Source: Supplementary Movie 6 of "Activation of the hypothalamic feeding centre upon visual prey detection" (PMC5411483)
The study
The authors image neuronal activity in previously unfed zebrafish larvae to ask how visual information about prey is handled in the brain, using Gal4 lines to express a calcium sensor in chosen groups of cells.

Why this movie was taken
Living paramecia may give smell as well as visual cues, so here a purely visual stimulus is used. A larva embedded in agarose faces a small screen on which a moving spot is projected. The Gal4 line gSAIzGFFM119B drives GCaMP6s (shown in grey, brighter when calcium rises) in cells of the pretectal area; the line also labels parts of the forebrain, olfactory bulb, preglomerular nuclei, optic tectum and cerebellum. Single view, spinning-disk confocal. Yellow circles at the start mark the left and right pretectum; other structures are not labelled. In the related figure the spot is 2.4° in diameter, moves at 100 deg/s and is shown from 0.3 to 3.4 s; it is not certain that this timing applies to the movie clock. The clock is in seconds, reading 14.0 s at the end. The meaning of the white line at the top is not stated; no scale bar.

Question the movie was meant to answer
Does GCaMP6s fluorescence in the pretectal area change when a moving spot is shown, and if so, when and on which side?

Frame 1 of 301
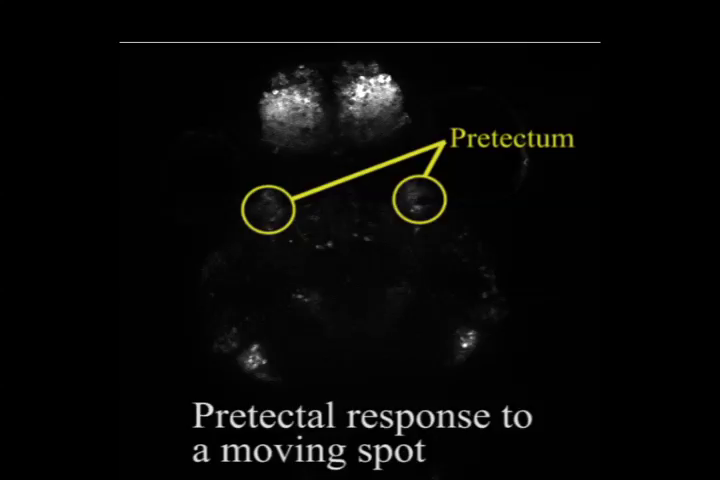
The larva's visual system is about to be tested with a prey-like spot, which, unlike a paramecium, has no smell. In zebrafish, retinal ganglion cell axons cross to the opposite side of the brain, ending mainly in the optic tectum and also in smaller fields, including some beside the pretectum. Other work shows that ganglion cells tuned to small moving objects supply one of these fields, AF7, so pretectal neurons could detect prey and help trigger hunting. A spot seen mainly by one eye should therefore excite the opposite pretectum first. When these neurons fire, calcium enters and GCaMP6s brightens, then fades over seconds, so the signal outlasts the spikes.

For now, the pretectal cells on both sides appear quiet: a sparse, dim group sits in each marked area, with a few brighter cells on one side. The paired forebrain lobes are far brighter, with probable olfactory bulb cells at their front, and two compact clusters glow farther back, perhaps cerebellar. Such brightness can reflect strong Gal4 expression as much as activity, so a single frame cannot show who is firing. What matters is each pretectum's change from this dim starting level.

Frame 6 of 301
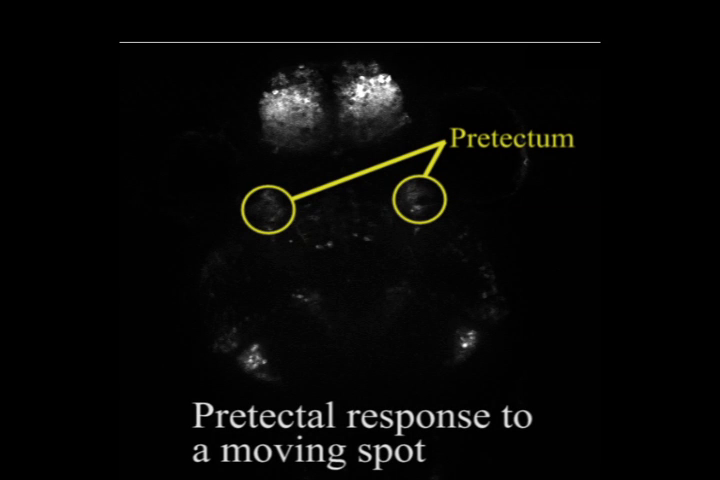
The pretectal neurons cannot yet be judged active or silent, because this opening appears to be one still picture held beneath the title. The same dim cells sit in both marked areas, and the forebrain and the two rear clusters keep their pattern and brightness. The slightly clearer texture in the pretectum comes with the same sharpening of faint tissue across the whole head, so it reflects video encoding rather than GCaMP6s brightening. Living cells recorded at successive moments should show some flicker from detector noise and ongoing activity, and none is seen here.

This steadiness is therefore no evidence about firing. The picture does give an anatomical reference: the few brighter cells in one pretectum are bright before any spot appears, so their brightness cannot be taken as a response to it.

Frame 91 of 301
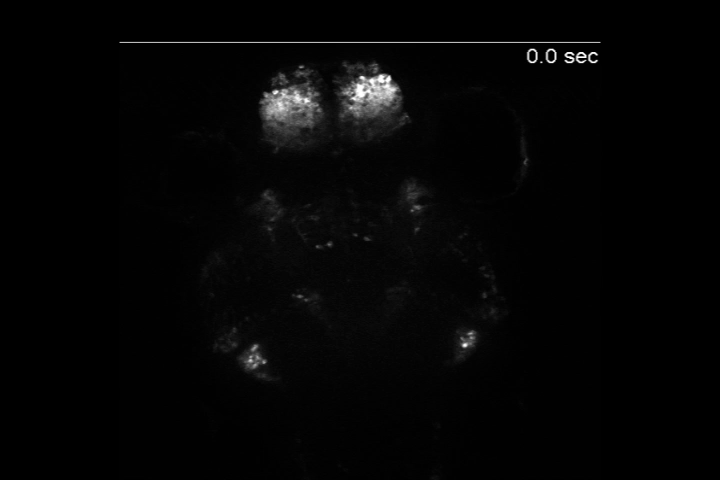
The pretectal neurons are at their pre-stimulus baseline: the clock has only now reached 0.0 s and no spot is visible. Both pretecta look slightly clearer than under the title, but so do the faint rim of one eye and dim tissue between the pretecta, while the pattern of labelled cells is unchanged. A change shared by both sides and by tissue outside the brain is probably due to the image encoding or the title's removal, not calcium entry into pretectal cells.

This frame is therefore the better reference. Each pretectum has a modest resting glow, with the same few brighter cells on one side, which could reflect stronger expression or ongoing firing. If a spot drives one eye, its calcium signal should appear after a short delay, because spikes must first load the cells with calcium and GCaMP6s then brightens over tenths of a second.

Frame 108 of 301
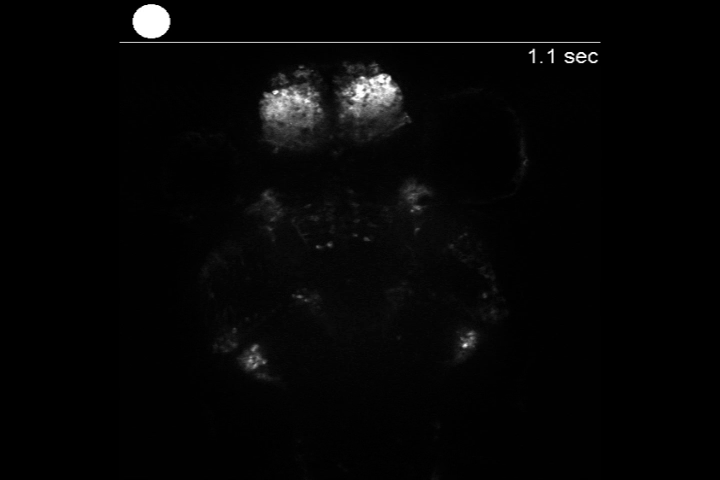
The pretectum opposite the spot's entry side begins to respond, and the entry-side pretectum follows more weakly. Both are flat until about 0.7 s. By 1.1 s the core of the opposite pretectum is about 30% brighter and the entry-side core about 10%, with a somewhat larger gain in the entry side's lateral projection. A cell at the front of the probable tectum opposite the entry side nearly doubles, and some cells between the pretecta also brighten. Crossed retinal input explains the stronger opposite response. The early weak one could come from the other eye seeing the spot near the front, or from signals crossing between the two sides.

Four bright cells between the pretecta stay unchanged, so a focus or encoding change is unlikely to be the cause. The opposite pretectum starts rising at about 0.8 s, just before the spot is drawn at 0.9 s. Neurons cannot answer a stimulus in advance, so the drawn spot probably lags the real one slightly. Its 0.9 s arrival does not match the related figure's 0.3 s onset.

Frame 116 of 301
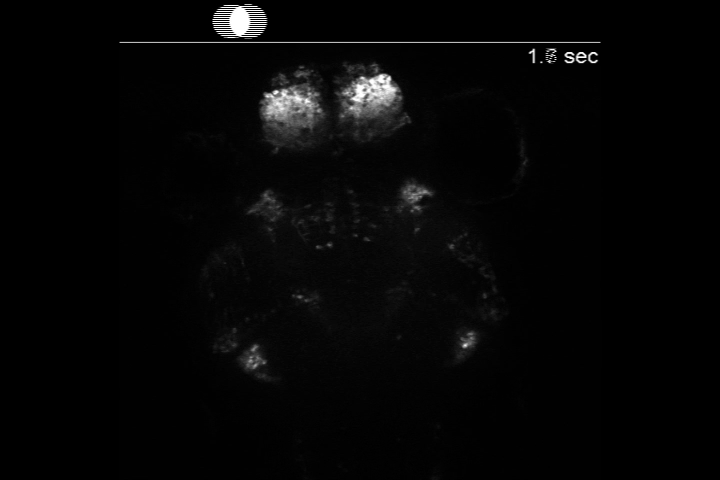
The pretectum opposite the spot is now strongly active: its core climbs from about 1.3 to 2.1 times baseline between 1.1 and 1.7 s while the spot is still crossing the half of the screen where it entered. The gain is concentrated in the forward part of the cluster, a haze at rest, so additional cells or their neurites are probably loading with calcium. A continuous climb fits repeated firing driven by crossed retinal input, each burst adding calcium before the sensor can fade.

The entry-side pretectum responds too, reaching about 1.5 times baseline and nearly twice baseline in its lateral projection. The spot has not yet reached the midline, so a strict hand-over from one visual half to the other cannot explain this. An overlapping frontal view in both eyes is one possibility. Another is relay across the midline: in other work, commissural neurons carry small-object responses to the tectum on the same side as the stimulated eye (PMC6884480).

The front tectal cell opposite the entry side and several cells between the pretecta brighten as well, but neighbouring cells do not and the forebrain gains only about 5%, so focus or encoding is not the main cause.

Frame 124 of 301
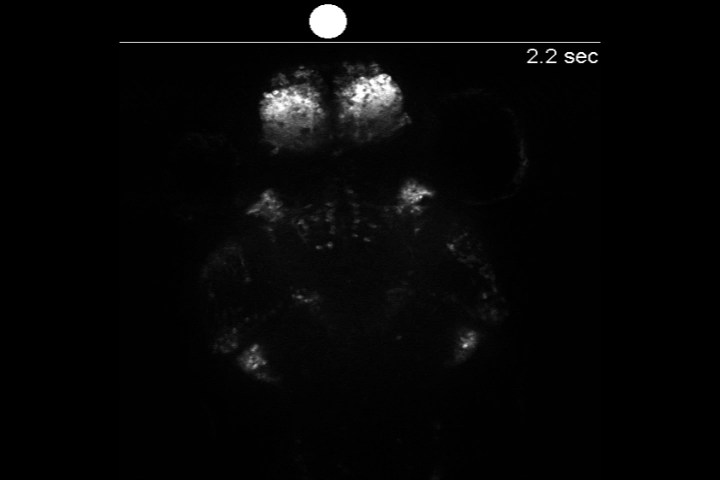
The entry-side pretectum is now climbing fastest, while the opposite one approaches its plateau. Between 1.7 and 2.2 s the entry-side core goes from about 1.5 to 2.2 times baseline and its lateral projection reaches about 2.7 times; the opposite core rises more slowly, from about 2.1 to 2.7 times. This acceleration comes as the spot nears the larva's midline, when the eye on the far side should see it better and drive this pretectum through its own crossed axons.

The response had already begun about half a second or more earlier, and the entry side passes its half-maximum only about 0.3 s after the opposite side. The two pretecta therefore overlap rather than taking turns. Overlapping frontal vision or signals relayed between the sides could supply the early part, with direct crossed input adding the steeper part.

Several cells between the pretecta continue to brighten while four bright neighbours do not, so these look like real responses rather than a sharper focus. The forebrain gains a few per cent, far less than either pretectum, and the two rear clusters do not rise.

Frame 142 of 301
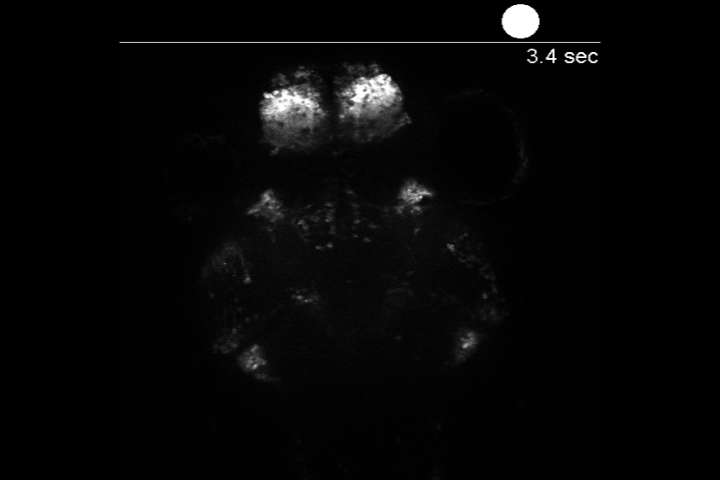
The visual response is now strong on the spot's entry side, in the front of the probable optic tectum as well as the pretectum. As the spot crosses the midline and moves into the far half of the screen, a hazy tectal patch and a thin process along its inner edge, which had been rising slightly, climb steeply between about 2.1 and 2.8 s and reach about three times baseline by 3.4 s. The far eye's crossed axons end on this side, so the timing supports the crossed-eye explanation. On the opposite side a front tectal cell had brightened much earlier, while the spot was still in its entry half. In other work the front of the tectum receives the frontal visual field (PMC7550190), which fits a spot passing the midline. The haze may be tectal neurites or pretectal axons; in other work, neurons beside AF7 project to the front of the tectum (PMC4281881).

Both pretecta peak between about 2.7 and 3.0 s, at roughly 2.9 times baseline in the opposite core and 2.6 times on the entry side, then begin to fade although the spot is still crossing. The forebrain gains less than a tenth, so the threefold tectal rise is unlikely to be a general brightness change.

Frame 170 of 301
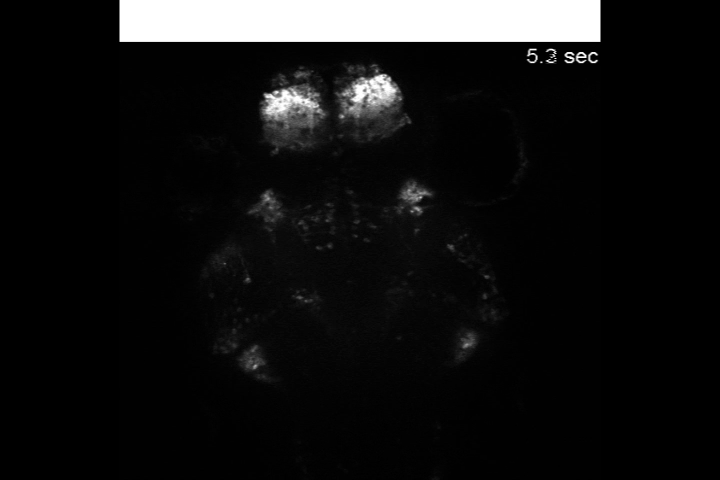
The spot response is winding down in both pretecta, while a separate group of cells switches on near the change of screen. The spot leaves by 4.0 s, when the screen area turns fully white. Both pretectal cores lose roughly a quarter of their rise by 5.3 s, and the entry side's lateral projection loses about half. Slow calcium clearance and slow sensor decay probably stretch this decline beyond the end of firing.

Against that trend, the small pair at the rear of the pretectum opposite the entry side brightens by about a third between 3.8 and 4.7 s. A fainter cell at the matching place on the entry side gains about half, and a tectal cell opposite the entry side doubles from 4.0 s. Four cells between the pretecta instead grow dimmer, though they had begun to fade earlier. Such opposite changes argue against a focus shift and suggest that the white screen is real light, exciting some cells and perhaps suppressing others; in other work a thalamic nucleus responds to both light onset and offset (PMC5670518).

The rear pair starts about 0.2 s before white is drawn. The first spot response also preceded its drawing, so the drawing probably lags. A late spot response remains possible.

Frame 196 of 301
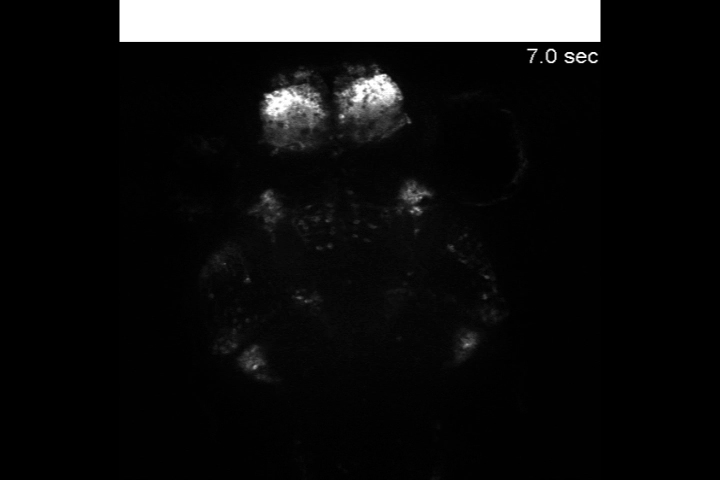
The spot response is still draining away on both sides. With no spot for about three seconds, the opposite pretectal core falls from roughly 73% to 58% of its peak rise between 5.3 and 7.0 s. The entry-side core falls similarly, its lateral projection keeps only about a quarter of its rise, and the tectal haze and the thin process beside it also fade. No spot-responding group rises again, so these cells are probably clearing leftover calcium rather than being driven anew.

The pair at the rear of the opposite pretectum and the matching cell on the entry side stay bright, and so does the tectal cell that came on with the white screen. A single brief burst should have begun to fade by now, so continued firing while the screen stays white is more likely. The four cells between the pretecta keep dimming. Sustained gains in one group beside a sustained loss in another fit cells of opposite light preference better than a single focus change, although bleaching or slow drift could add to the dimming.

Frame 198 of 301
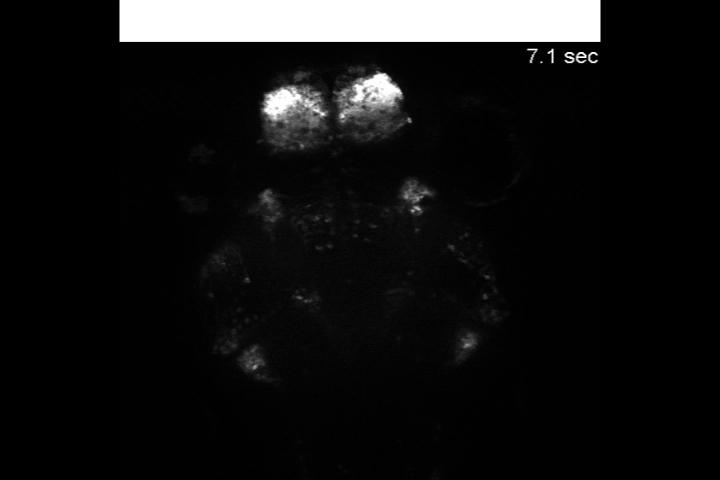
The larva probably makes a small, abrupt movement here, perhaps a muscle twitch against the agarose, rather than a new neural response. Within about 0.1 s, the forebrain lobes show a different pattern of cells and lose the thin line along one rear edge, while one eye's rim fades and faint patches appear in the other eye. These opposite changes in the eyes, together with the new forebrain detail, fit a slight tilt of the head through the focal plane, with eye rotation possibly adding to it. A stage or focus shift could look similar.

The brighter core of the forebrain lobes therefore cannot be read as firing. Both pretecta keep nearly the same GCaMP6s pattern, including the bright pair at the rear of one, so there is no sign of a pretectal burst with the movement. The spot left about three seconds ago, so nothing here ties the movement to it. Small brightness differences after this point need caution, because different cells may now lie in focus.

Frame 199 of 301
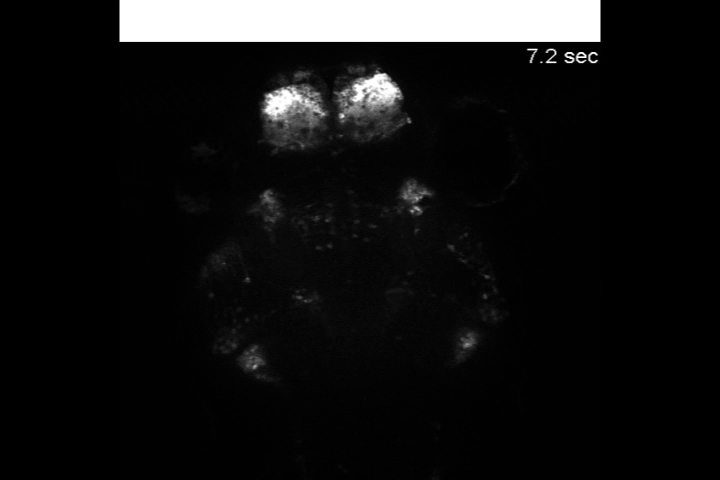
The larva's head is probably still settling after the abrupt movement, and the pretectal neurons show no new response. Within another 0.1 s the forebrain lobes resolve into finer grain, with many small dark holes in their bright front halves, and the probable olfactory bulb cells ahead of them look crisper. The holes are probably nuclei, from which GCaMP6s is largely excluded, or unlabelled cells. At the same time, one eye's rim becomes a little more complete and the faint patches in the other eye change shape. Such joint changes fit a slightly different plane, or less motion blur, better than a burst of firing.

Both pretecta keep their overall brightness and outline, and the bright pair at the rear of one persists, with only slight changes in texture. A pretectal burst triggered by the movement might still be too recent for slow GCaMP6s to show fully, so the next few tenths of a second are the better test.

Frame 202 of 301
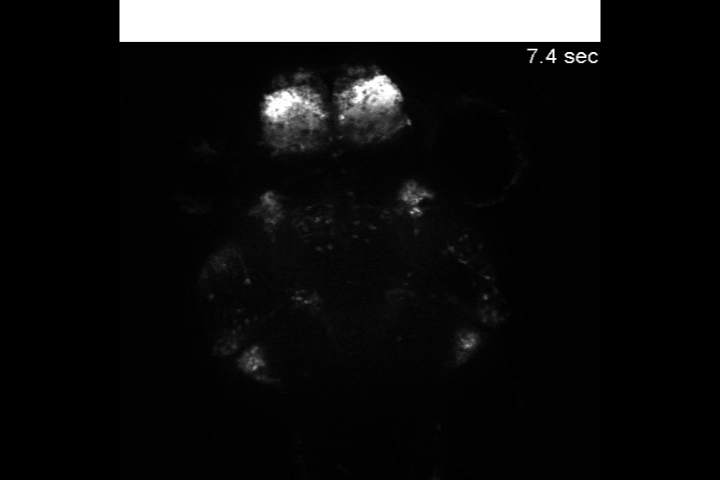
The larva makes a second small shift, about 0.3 s after the first, and the pretectal neurons still show no burst. At 7.4 s the forebrain, pretecta and cells between them jump slightly tailward together within one image, keeping their arrangement, and the faint patches in the eye on the spot's entry side fade. This looks like a second step of the same movement rather than slow relaxation in the agarose.

The core of the opposite pretectum dims by a few per cent in that same instant, too quickly for GCaMP6s decay, so the loss reflects a new plane. A strong burst should have begun to brighten the pretectal cells by now, which weakens the idea of a movement-triggered pretectal response.

The two rear clusters behave differently. They lie where other movies from this study mark the cerebellum, and they have brightened by about 7% since the movement began. A gradual gain on both sides could be movement-related cerebellar firing, but it is still small enough that the change of plane cannot be excluded.

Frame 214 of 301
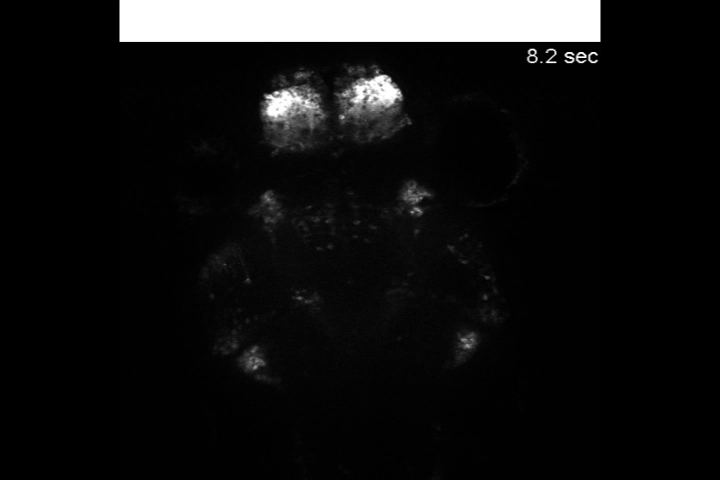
The cerebellum, rather than the pretectum, responds to the movement. From 7.4 to about 7.8 s the two rear clusters keep brightening, to roughly 14% and 20% above their level before the first shift, and then level off. The forebrain and eyes changed in single steps, whereas these clusters climb over more than half a second on both sides, as GCaMP6s does when cells fire. In other work most cerebellar Purkinje cells are strongly driven by tail and eye movements (PMC6374073); which labelled cerebellar cells respond here is not known. The response also makes a pure stage or focus shift less likely, because the animal itself seems to have moved.

Both pretecta stay in the slow tail of their spot response. More than a second after the movement began, enough for even a moderate burst to show, neither has risen. The rear pair opposite the entry side stays bright, which fits continued firing while the screen is white.

The forebrain and both eyes have drifted much of the way back toward their appearance before the movement, so most of their change was a passing tilt. A small tailward offset remains.

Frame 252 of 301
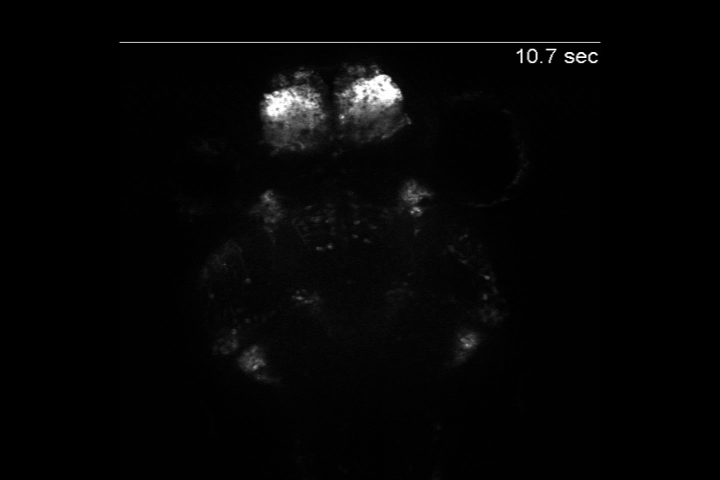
The darkened screen probably excites some cells after all, though not the main pretectal clusters. The screen area turns black at 9.0 s. Four bright cells between the pretecta, which had lost nearly half of their brightness since the spot passed, stop fading at about 8.7 s and then brighten steadily, regaining about 45% above their lowest level by 10.7 s. A return that starts almost exactly with darkening fits cells that fire more in the dark or are released from inhibition by light. Their turn comes slightly before black is drawn, as expected if the drawing lags the real stimulus.

The pair at the rear of the pretectum opposite the entry side and the matching cell on the entry side dim slowly once the dark period is under way, the reverse pattern. Both main pretectal clusters only continue their slow decline, so darkening does not strongly excite them. Opposite changes in neighbouring cells argue against focus drift or bleaching as the whole explanation.

The cerebellar clusters fade by about a tenth, as they should once movement-related firing has stopped.

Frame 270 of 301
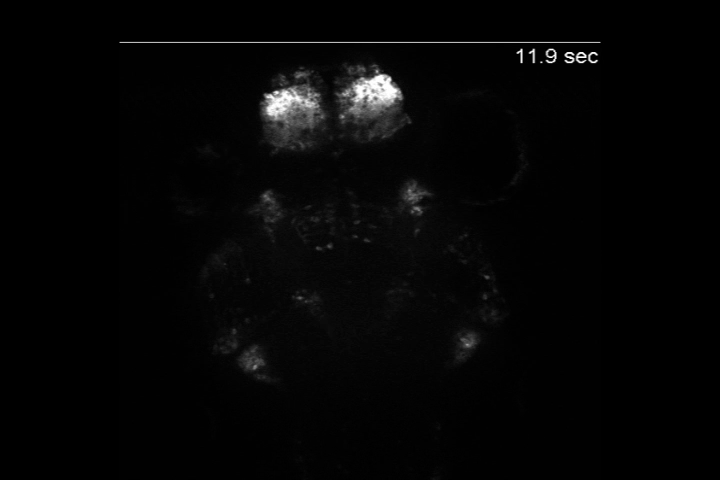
Both pretecta continue their slow decline, while the four cells between them keep recovering in the dark. Between 10.7 and 11.9 s these cells brighten a little further and come close to their level before the spot. About three seconds have passed since the screen darkened, enough for even this slow sensor to show a delayed burst, so a strong late response to darkness in the main pretectal clusters is unlikely.

The pair at the rear of the pretectum opposite the spot's entry side is still visible but dimmer: since the screen went black it has lost about half of the brightness it gained near the white onset, and the matching cell on the entry side has lost more. The spot-driven pretectal cores took about four seconds to lose half of theirs, so this fall is as fast as loss of a light-driven input would predict. The glow that remains is partly the pair's resting brightness.

The forebrain pattern is unchanged, although the forebrain and pretecta slip slightly headward, so part of the last dimming may be focus drift.

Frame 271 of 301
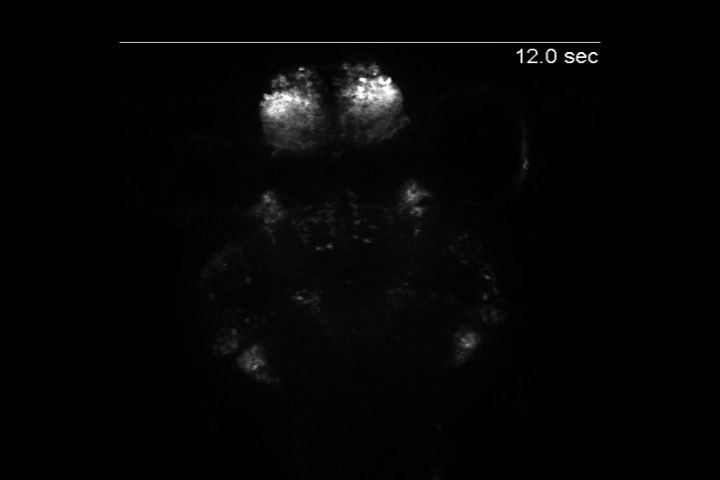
The larva probably makes a second small, abrupt movement, about five seconds after the first, rather than producing a new burst of neural activity. Within 0.1 s, the forebrain lobes lose many of the dark holes in their bright fronts, while a few distinct bright cells appear along their front edges and their rear halves become smoother and more fibrous. At the same moment, the rim of the eye opposite the spot's entry side shrinks to a brighter outer segment, and the faint patches in the other eye fade. Such simultaneous gains and losses fit a slight head tilt bringing different cells into the plane, perhaps with eye rotation; a stage or focus shift is also possible.

Both pretecta keep their position and overall GCaMP6s level, so no burst accompanies the movement, though it is too soon to see a delayed one. The bright rear pair looks less distinct, but this sudden change probably reflects the new plane rather than reduced firing.

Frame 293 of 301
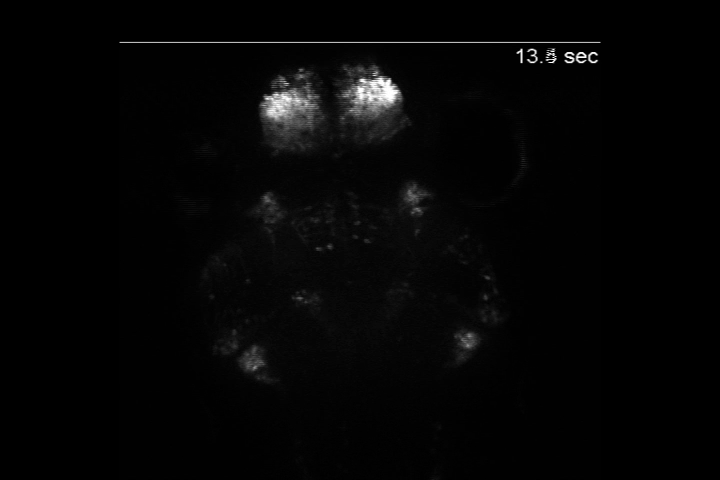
The cerebellum again responds to movement, while the pretectal neurons give no delayed burst. Over the first 0.4 s after the 12.0 s movement the two cerebellar clusters gain about 5% and 9%, a smaller rise than after the first movement. Both pretecta decline only slightly from 12.0 to 13.2 s, and more than a second is enough for the sensor to reveal all but a weak response. The forebrain's altered cell pattern also persists, which supports a held change of plane rather than a calcium transient that should have begun to fade.

By about 13.4-13.5 s the larva is moving again, perhaps with eye rotation. The forebrain fronts are striped because the video interleaves two moments here, and the eyes change at the same time: the rim of one eye weakens and faint patches begin to return in the other. The cerebellar clusters start rising again from about 13.3 s, almost together with this shift, which supports an active movement by the larva.

Both pretecta and the cells between them barely shift. It is too early to exclude a pretectal burst following this movement.

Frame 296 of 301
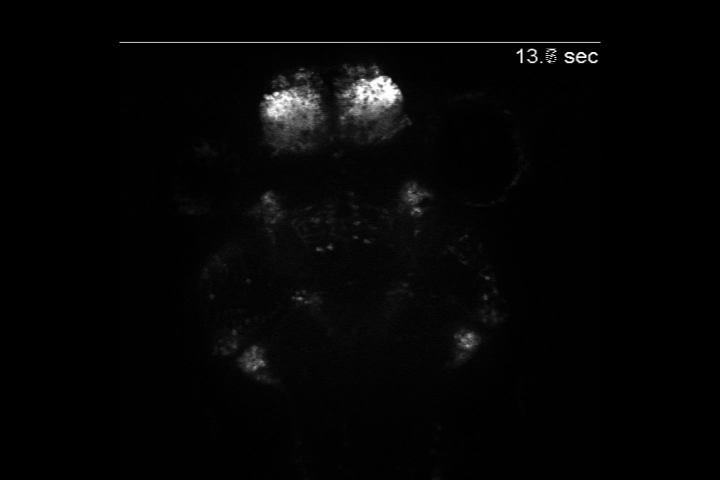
The cerebellum is now clearly active again, and the pretectal neurons show no new response. Between 13.5 and 13.7 s both cerebellar clusters keep climbing, to about 13% and 21% above their level before this movement. As before, the rise is gradual and on both sides, so it fits movement-related firing better than the sudden change of view elsewhere.

The larva's head has probably tilted part of the way back toward the position it held before 12.0 s. By 13.5 s the forebrain fronts have regained many small dark holes and the more granular texture lost then. The patches in the eye on the spot's entry side remain, while the other eye's rim becomes thinner and more broken. Recovery of a similar cell pattern supports a reversible change of plane, perhaps with eye rotation, over a forebrain calcium event.

Both pretecta keep nearly the same GCaMP6s level and outline. The rear pair opposite the entry side looks slightly more distinct again, which supports the view that its blurring at 12.0 s came from the changed plane rather than reduced firing. Only about 0.2 s has passed since the movement, so a weak or delayed pretectal response cannot yet be excluded.

